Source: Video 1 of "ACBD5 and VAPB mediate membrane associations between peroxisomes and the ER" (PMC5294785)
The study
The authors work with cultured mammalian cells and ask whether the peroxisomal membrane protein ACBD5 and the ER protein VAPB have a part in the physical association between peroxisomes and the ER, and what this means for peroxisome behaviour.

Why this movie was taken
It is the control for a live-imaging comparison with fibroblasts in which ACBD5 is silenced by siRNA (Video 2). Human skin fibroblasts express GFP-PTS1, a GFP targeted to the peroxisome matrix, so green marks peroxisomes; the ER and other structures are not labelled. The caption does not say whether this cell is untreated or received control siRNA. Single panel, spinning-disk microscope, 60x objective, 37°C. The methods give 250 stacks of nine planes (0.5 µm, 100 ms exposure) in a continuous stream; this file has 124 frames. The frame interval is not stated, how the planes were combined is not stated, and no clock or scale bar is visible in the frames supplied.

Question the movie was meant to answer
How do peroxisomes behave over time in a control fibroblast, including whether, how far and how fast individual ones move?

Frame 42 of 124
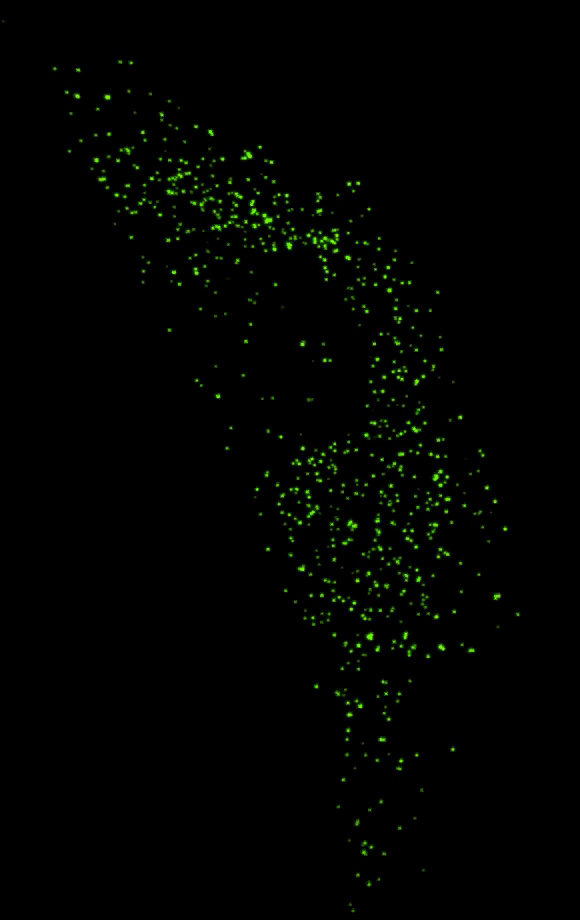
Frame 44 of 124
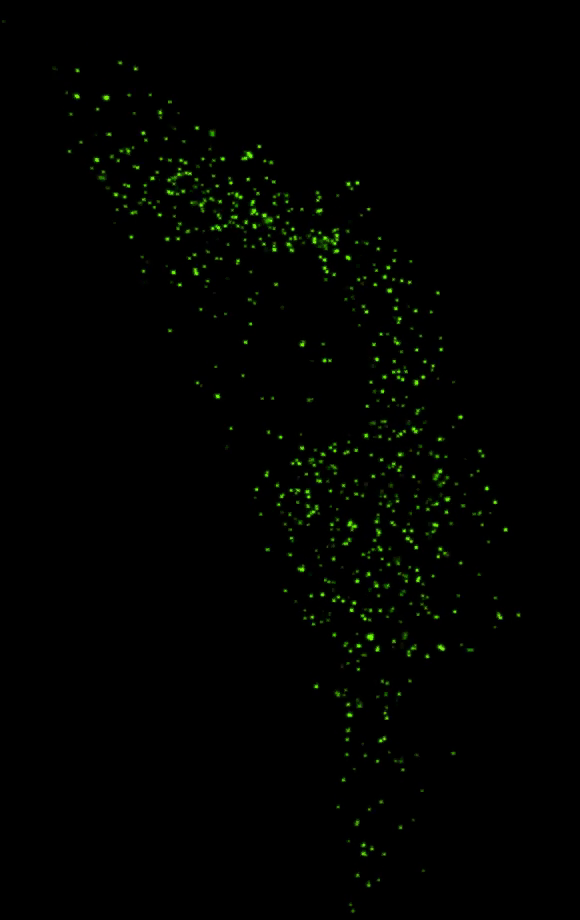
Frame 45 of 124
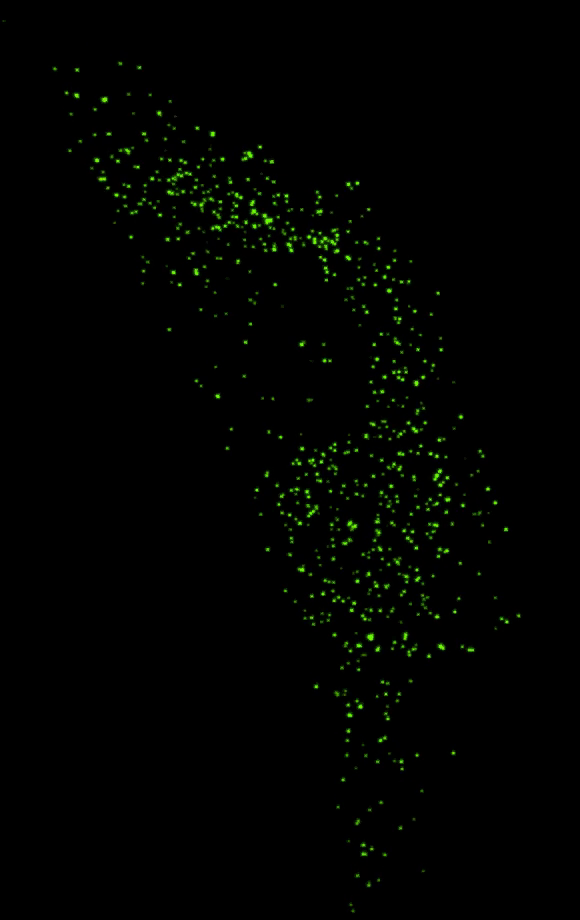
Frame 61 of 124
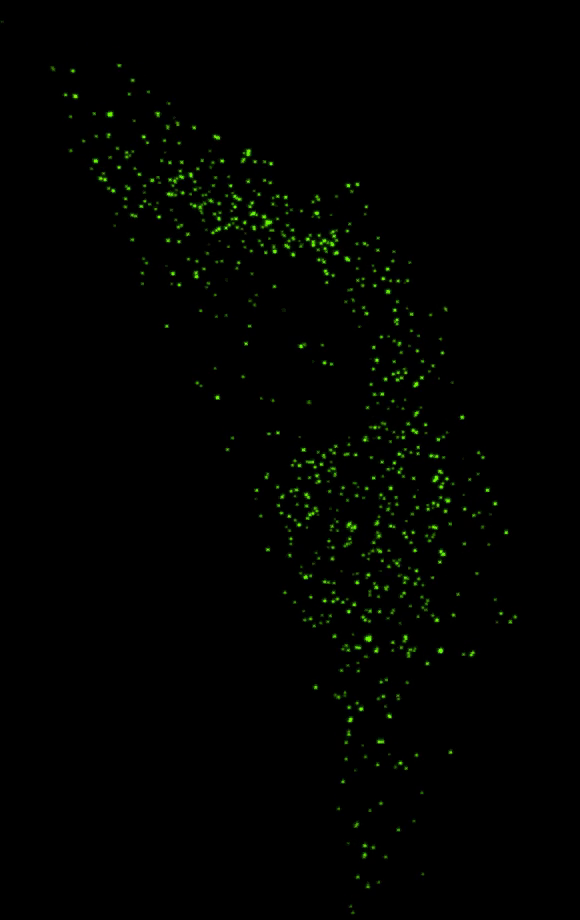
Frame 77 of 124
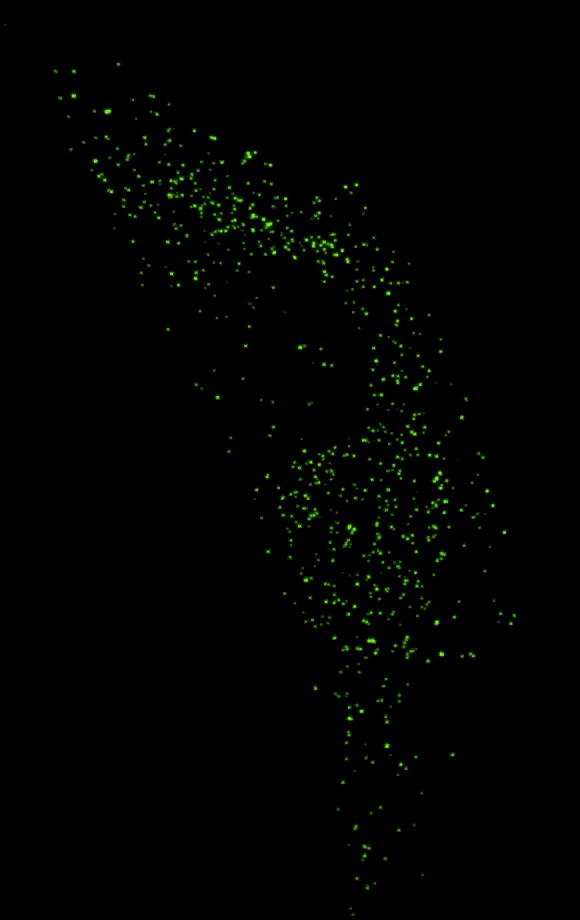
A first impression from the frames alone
One peroxisome creeps across the nuclear region, passes a resident closely, and displaces nothing. Seen: a peroxisome starts on one side of a resident, passes within about a width of it around frames 64-81, and continues away from the dense lobe in nearly the same direction. It halts near a dim pair after about frame 105. The resident only follows the general drift, and the creeper moves against that drift. Inference: motion this slow, persistent and solitary fits neither jiggling nor the fast runs. The peroxisome could ride a sliding ER tubule, a microtubule being transported, or actin cables over the nucleus. Passing without disturbing the resident suggests a separate track or a different height, above versus below the nucleus.

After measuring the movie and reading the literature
One peroxisome creeps slowly along a straight line
In one control skin cell, one peroxisome out of about 800 tracked segments stayed nearly still for 55 frames, then moved steadily about 36 pixels along a nearly straight line, some fifteen times slower than a fast runner in the same cell, and parked; whether it walked or was carried cannot be told from this movie.

The event is real and single: 1 peroxisome in 1 control cell, the only slow directed run over 20 px among 802 track segments. It stays near the lower-left fringe of the sparse region for 55 frames, travels 35.6 px along a nearly straight line by frame 104, and parks below a dim pair. Drift is smooth and opposite, the spots stay resolved, and a random walk cannot reach that distance. The first reader's start, frame 42, is early.

Two parts of the reading weaken. The pass is not close: 6.9 px between centres, about 2.4 spot widths, so an undisturbed resident is expected and tells nothing about height or track. Other candidate passes are few, and two neighbours apparently shifted more than 6 px, unchecked for linking errors, so 'displaces nothing' holds for this pass only. And 'across the nuclear region' is a guess: no nuclear label, zero background, and a path along the edge of the sparse area.

The slowness holds up. I first thought the frame interval might average ordinary fast runs and pauses. Simulation went against this: at the fast runner's 12 px/frame, runs of 0.5 px or more would make steps too variable. The creep is therefore slow in itself, about 0.04-0.085 µm/s if 0.11 µm/px and 0.9-2 s/frame, both inferred. I also withdraw the claim that small excursions retrace the line: only frames 1-8 do, and residual drift gives stationary peroxisomes similar axes.

Cause is untested. Own motors, slowed by opposition or a tether, are my best guess (about 45%); being carried by an ER tubule or microtubule is nearly as likely (about 40%). No neighbour moves with it, but few are near enough to decide. Sheet-like actin flow is unlikely, since close neighbours stand still.

Video 2 has one comparable run, 26 px in 894 segments; one cell each supports no comparison. The paper pools speeds (control mean 70 nm/s) and plots 20-frame trajectories; this run would be an outlier there and is not described in what I read. The nearest paper opened, PMC10640649, has rest-to-directed switching but fast directed motion. Related work uses a 0.24 µm/s cut-off for microtubule motion; at most 2 of the creeper's 50 steps pass it, so a directed run would be counted as undirected. That caution, and one slow example, is what is left. The nine-plane stacks plus ER and microtubule labels would separate walking from being carried.

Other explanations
1. Carried by a sliding or extending ER tubule or a moving microtubule (about 40%). For: genuinely slow, persistent and solitary. Against or missing: nothing nearby moves with it, but few peroxisomes are close enough to test; uneven speed and abrupt stop fit either cause.
2. Actin flow or a cable over the nucleus (about 12%). Against: resident and dim pair move only 0.2-0.7 px along the line during the run, so no sheet-like flow; a single cable is not excluded.
3. Averaged ordinary fast runs and pauses (about 2%): rejected in simulation for runs of 0.5 px or more.
4. Artefact: swap, drift, splice (under 1%). Spots resolved, kymograph continuous, drift smooth and opposite. Random walk: excluded.
'Different height or separate track' is not needed: a 6.9-px centre gap (about 0.7 µm inferred) leaves room in the plane for peroxisomes averaging 0.33 µm. Brightness gives no sign of height change: creeper and resident both fall to about 0.8 of the references. 'Across the nucleus' is unproved: the background is zero and the path skirts the lower-left fringe of the sparse area.

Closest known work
Nearest: PMC10640649 (opened, find passages). HEK293 peroxisomes switch between random and directed microtubule states within a track. Same: rest-to-directed switching. Differs: 10 frames/s, directed mean 1.2 µm/s. What is left as new: one directed run at 0.04-0.085 µm/s (inferred scale) lasting about 48 frames.
PMC5888202 (opened, find passages): calls only speeds above 0.24 µm/s microtubule-dependent; 2 of 50 creeper steps exceed this at 0.9 s/frame and 0 of 50 at 1.8 s.
PMC6307868 (opened, find passages): neuronal peroxisomes, average 0.012 and maximal 0.1 µm/s, with a 1-5 µm class described as largely oscillating; so such speeds and distances are known.
PMC2975642 (opened, find passages): saltation, oscillation, arrest; no slow directed class in those passages.
PMC6284566 (opened, find passages): short-range movement is 85-95% and poorly characterised.
PMC10645962 (opened, find passages): cites motor speeds of 0.02-2 µm/s, so a slow motor is possible.
PMC8355327 (opened, find passages): ER tubule tracking; nothing on peroxisomes in the passages found.
PMC2132450 could not be opened. Searches for carried peroxisomes gave no mammalian peroxisome match.

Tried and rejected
Rejected by measurement: identity swap, drift, splice, random walk, averaged fast stop-and-go. Came out against me: shared axis of small excursions as evidence of a fixed track; sampling as the cause of slowness. Uninformative: faint background as nuclear outline (zero), brightness as height. Passing events as a class: control neighbours shifted 6.75, 1.23 and 0.38 px (creeper's pass is the last, at 7.0 px), Video 2 6.72 px, against a background median of 1.07 and 1.7 px; the two large shifts were not checked for linking errors, so 'passing displaces nothing' is not general.

